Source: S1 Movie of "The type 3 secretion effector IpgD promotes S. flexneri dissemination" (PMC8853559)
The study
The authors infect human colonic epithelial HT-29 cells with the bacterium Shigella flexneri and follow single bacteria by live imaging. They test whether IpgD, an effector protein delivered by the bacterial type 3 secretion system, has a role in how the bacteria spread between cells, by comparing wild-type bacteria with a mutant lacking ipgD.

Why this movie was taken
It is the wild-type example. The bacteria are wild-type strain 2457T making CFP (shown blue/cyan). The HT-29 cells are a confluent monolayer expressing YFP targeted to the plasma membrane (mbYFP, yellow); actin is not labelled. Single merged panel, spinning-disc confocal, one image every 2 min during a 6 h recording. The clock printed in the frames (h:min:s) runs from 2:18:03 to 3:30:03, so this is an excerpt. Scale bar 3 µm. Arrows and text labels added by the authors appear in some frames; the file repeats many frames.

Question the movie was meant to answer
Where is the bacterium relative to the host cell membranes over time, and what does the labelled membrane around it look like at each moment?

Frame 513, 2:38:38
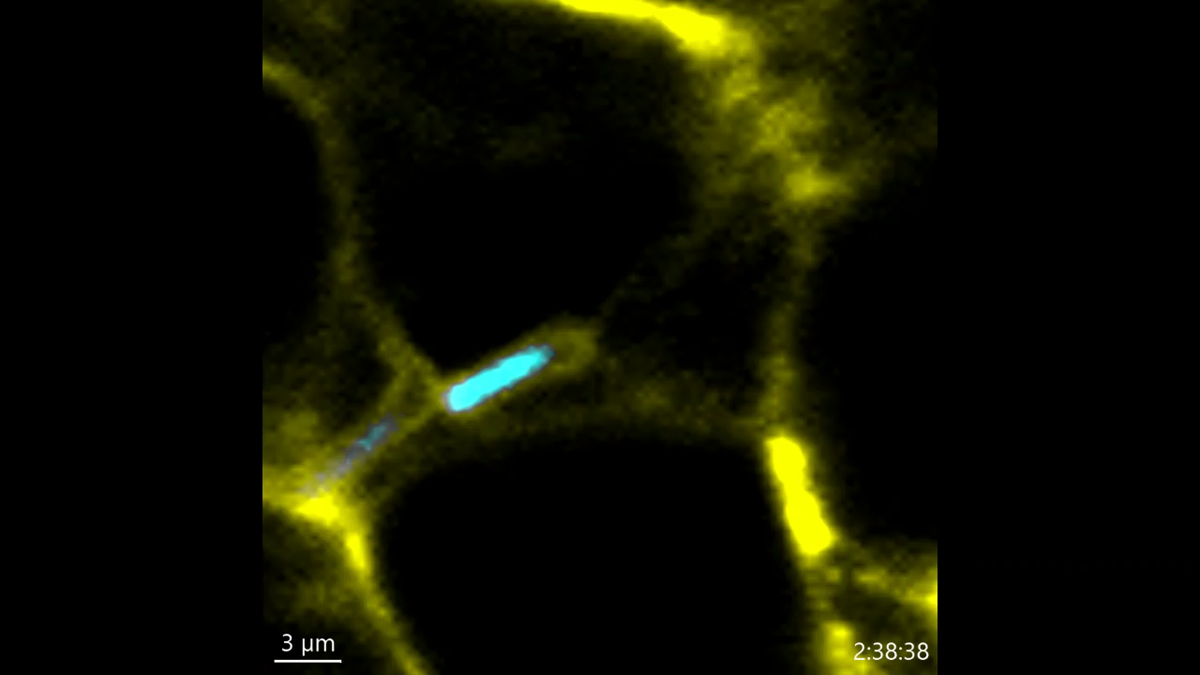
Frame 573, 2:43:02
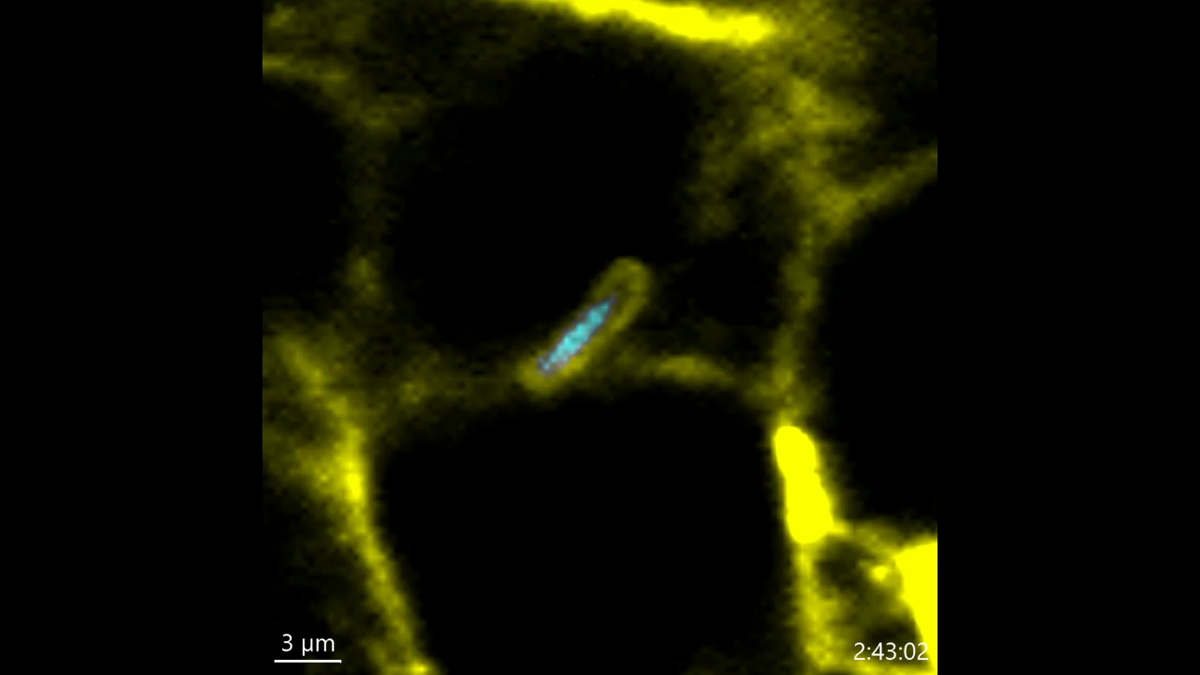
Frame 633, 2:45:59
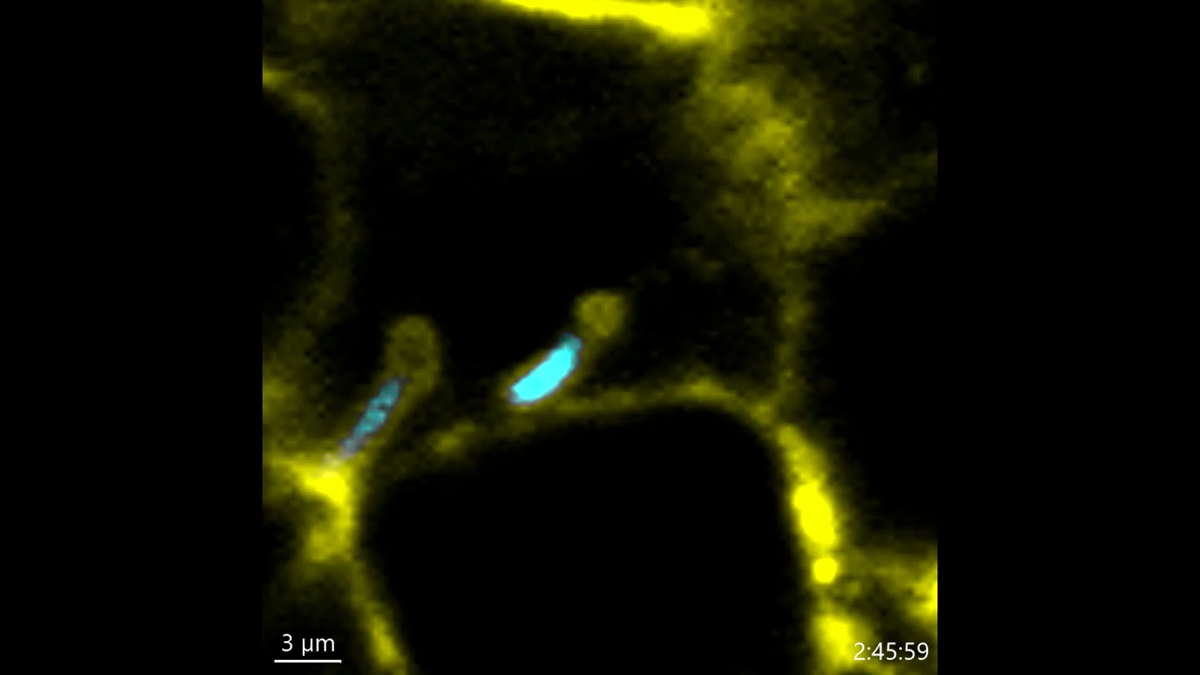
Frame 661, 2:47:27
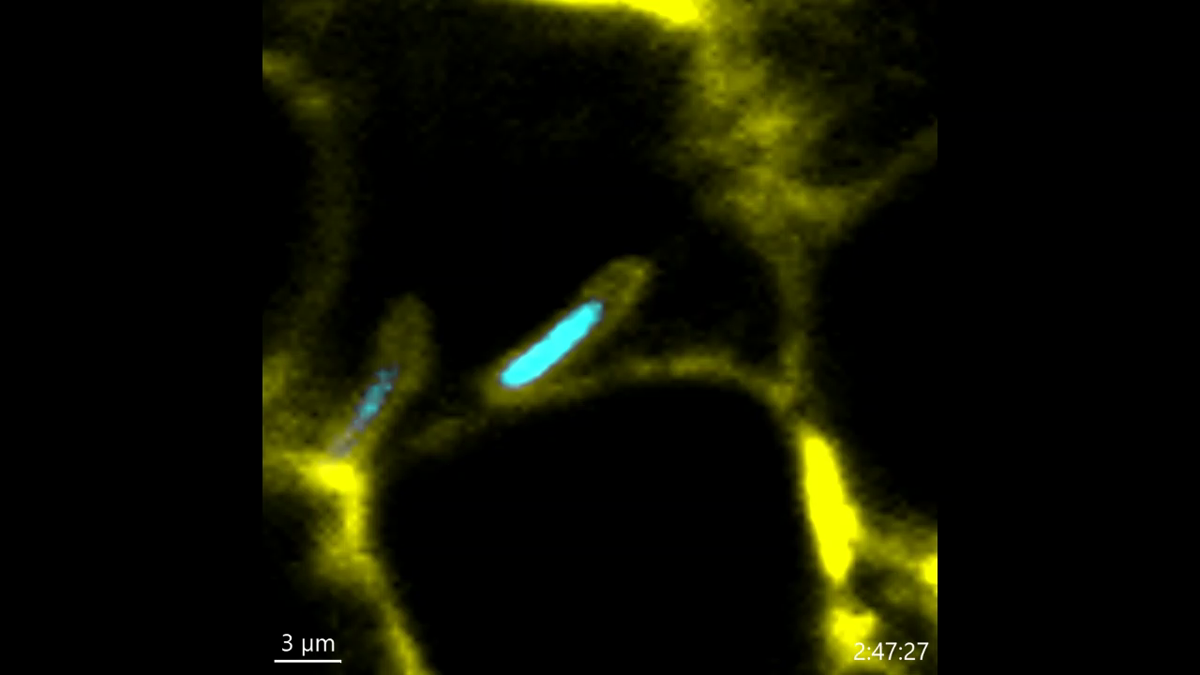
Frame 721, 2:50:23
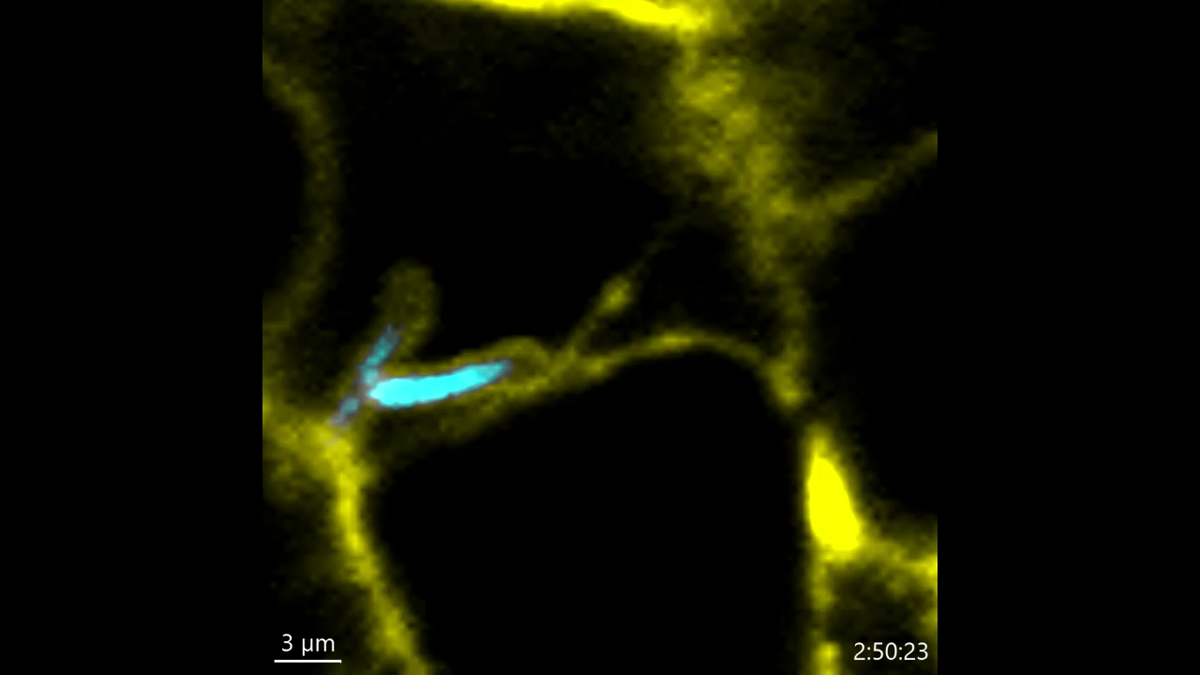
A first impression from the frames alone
The rod seems to lengthen inside its capsule until it fills it, just before escape. Seen: my rough contact-sheet estimates of the rod's longest projected length are about 4.5 µm at 2:21:00, 7 µm at 2:56:16 and nearly 9 µm, gently curved, at 3:28:35. The whole capsule, including its rear lumen, was about 9 µm long at 2:56:16. The rear lumen was 1-2 µm at 3:03:36, small at 3:06:33 and unresolved by 3:15:22. Escape is marked at the next image after the longest length. Tilt can shorten a rod in projection but cannot lengthen it, so the rising maximum suggests growth over the hour, although the fast steps are tilt. Inference: growth may use up slack membrane and strain a tight vacuole, helping type 3 secretion to open it, so escape time could depend partly on bacterial size. The earlier notes treat each length change as tilt and do not connect growth, lumen loss and escape.

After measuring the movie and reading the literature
Shigella probably lengthens inside its vacuole before escape
In the one bacterium that could be followed, a Shigella trapped in a membrane sac most likely grew longer before it got out, but the spare room at the sac's end was already gone some 24 minutes earlier, and the movie cannot show whether growth used up that room or helped open the sac.

This is one bacterium and one escape. The tests needed for the mechanism (3D lengths, a rupture marker, changed growth, many vacuoles) cannot be run on these files.

A wild-type Shigella pushes into a neighbouring cell, is enclosed in a membrane capsule, and is marked as free at 3:30:03. The first reader proposed that it grew until it filled the capsule, and that the tight fit helped it out.

The length part holds as a projected measurement: 4.63 µm at 2:21:00, 7.08 at 2:56:16, 8.72 at 3:28:35, not explained by display blooming. I infer ordinary growth, doubling in about 74 min. Tilt shortens a rod but cannot lengthen it, and a constant 8.7 µm rod would need tilts of 58 and 39 degrees in two images whose poles are sharp. The rod may have been two attached daughters at the end; the next image, 5.18 µm, fits division or tilt.

The filling part is only half there. The gap behind the rod falls from 1.8 to 0.55 µm between 2:54:48 and 3:06:33. Over 2:54:48-3:12:25 the projected rod did not lengthen (10 of 11 images, slope -0.013 ± 0.018 µm/min), while the projected capsule shortened from 9.3 to 7.9 µm. Either the capsule closed in, or rod and capsule were both tilted and growth was hidden; the rod/capsule ratio, rising 0.75 to 0.90, fits both. Pole sharpness cannot decide, since it misses tilts of about 30 degrees. Against a tight fit until escape, membrane wider than the rod reappears in two images at 3:21-3:23, and coating is uneven in the longest images, by early opening or focus. The gap had closed about 24 min before escape.

The two other movies contain no such vacuole. The source paper measures neither length nor lumen. Its S3 Fig shows many wild-type bacteria leaving DMVs within 10-30 min (by eye), less than half of the doubling time estimated here, so large growth in the DMV is unlikely to be required in general; size at entry could still matter.

The idea is in print. The same laboratory's IpgB1 paper suggests that tension from bacterial growth may help rupture the vacuole. Bacteria lacking type 3 secretion divide inside vacuoles, at least five in one, without escaping, so growth alone does not open them. What is left as new is a single wild-type example of probable growth and lumen loss before escape; that one led to the other is untested.

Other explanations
1. Capsule shortened, rod not growing meanwhile (about 45% for lumen loss). For: in 2 comparable images, 2:56:16 and 3:12:25, the rods are 7.08 and 7.15 µm and the capsules 9.17 and 7.92. Against: tilt in each is unknown to about 30 degrees.
2. Hidden growth in a tilted capsule of constant length (about 45%). For: rod/capsule ratio, less sensitive to tilt, rises 0.75 to 0.90; a constant 9.26 µm capsule implies rods of 6.9 to 8.4 µm, leading into 8.7. Some tilt must exist, as a rod cannot shrink. Against: needs 20-38 degrees in nearly all later images; constancy is assumed.
3. Rod length constant, all tilt (about 12%). For: swings such as 4.1 to 7.1 µm in 1.5 min are tilt. Against: sharp poles at 5.35 and 7.08 µm.
4. The 8.7 µm object is two attached daughters that part near escape (about 35%, compatible with growth). For: slight bend, width dip at most 0.1 µm, next image 5.18 µm. Against: no septum resolved, no second daughter found in the plane; the 5.18 µm rod has one blurred pole (1.09 µm), so tilt also fits.
5. The capsule was already opening in the last images (about 30%). For: uneven coating. Against: the poles are partly out of focus there, which also dims membrane.
6. Display blooming (below 5%): width-corrected rise remains.

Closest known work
Nearest: PMC8903249 (opened; same laboratory, HT-29 mbYFP). Its Discussion proposes that 'the tension applied to the vacuole as a consequence of bacterial growth', with IpgB1 antagonising RhoA recruitment, may lead to rupture and DMV escape. Same idea; it gives no length or lumen measurement in the passages read. Also ipgB1 bacteria divide in VLPs and branch, with no difference in DMV time between branching and non-branching.
PMC4236203 (opened): bacteria lacking mxiG are trapped in vacuoles and keep dividing, one into at least five, without escape by 180 min. So growth inside is known and is not sufficient.
PMC12421969 (opened): the IpaC pore is needed for DMV escape; whether donor-membrane breakdown is mechanical is left open; no length relation in the passages read.
PMC10844605 (opened): dynein/microtubule force displaces membrane of the entry vacuole; external force, not growth.
Searches 21, 29, 36 gave no direct test of growth-driven rupture. Left as new: one wild-type example with measured lengthening and lumen loss before escape.

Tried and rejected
Blooming: three thresholds and length minus width; rejected as cause. Pole-sharpness test for tilt: detects the strong tilts but misses about 25-30 degrees, so it cannot decide why the lumen closed; my earlier preference for capsule shortening was withdrawn because of this. First capsule-edge script ran into neighbouring membranes and crashed; the replacement is unreliable where membranes touch, so no capsule length is claimed for 3:24-3:28. Frames 220 and 730 were mis-segmented and frame 1030 was out of focus; not used in the trend. A second daughter was sought in the last image at low threshold; only dim objects in the region of the earlier neighbouring bacterium were found. Rod-like objects in S2 measure about 2-5.5 µm, plus one of 11-13 µm, possibly a chain, so 8.7 µm is not exceptional. Escape against length could not be tested: one escape only.

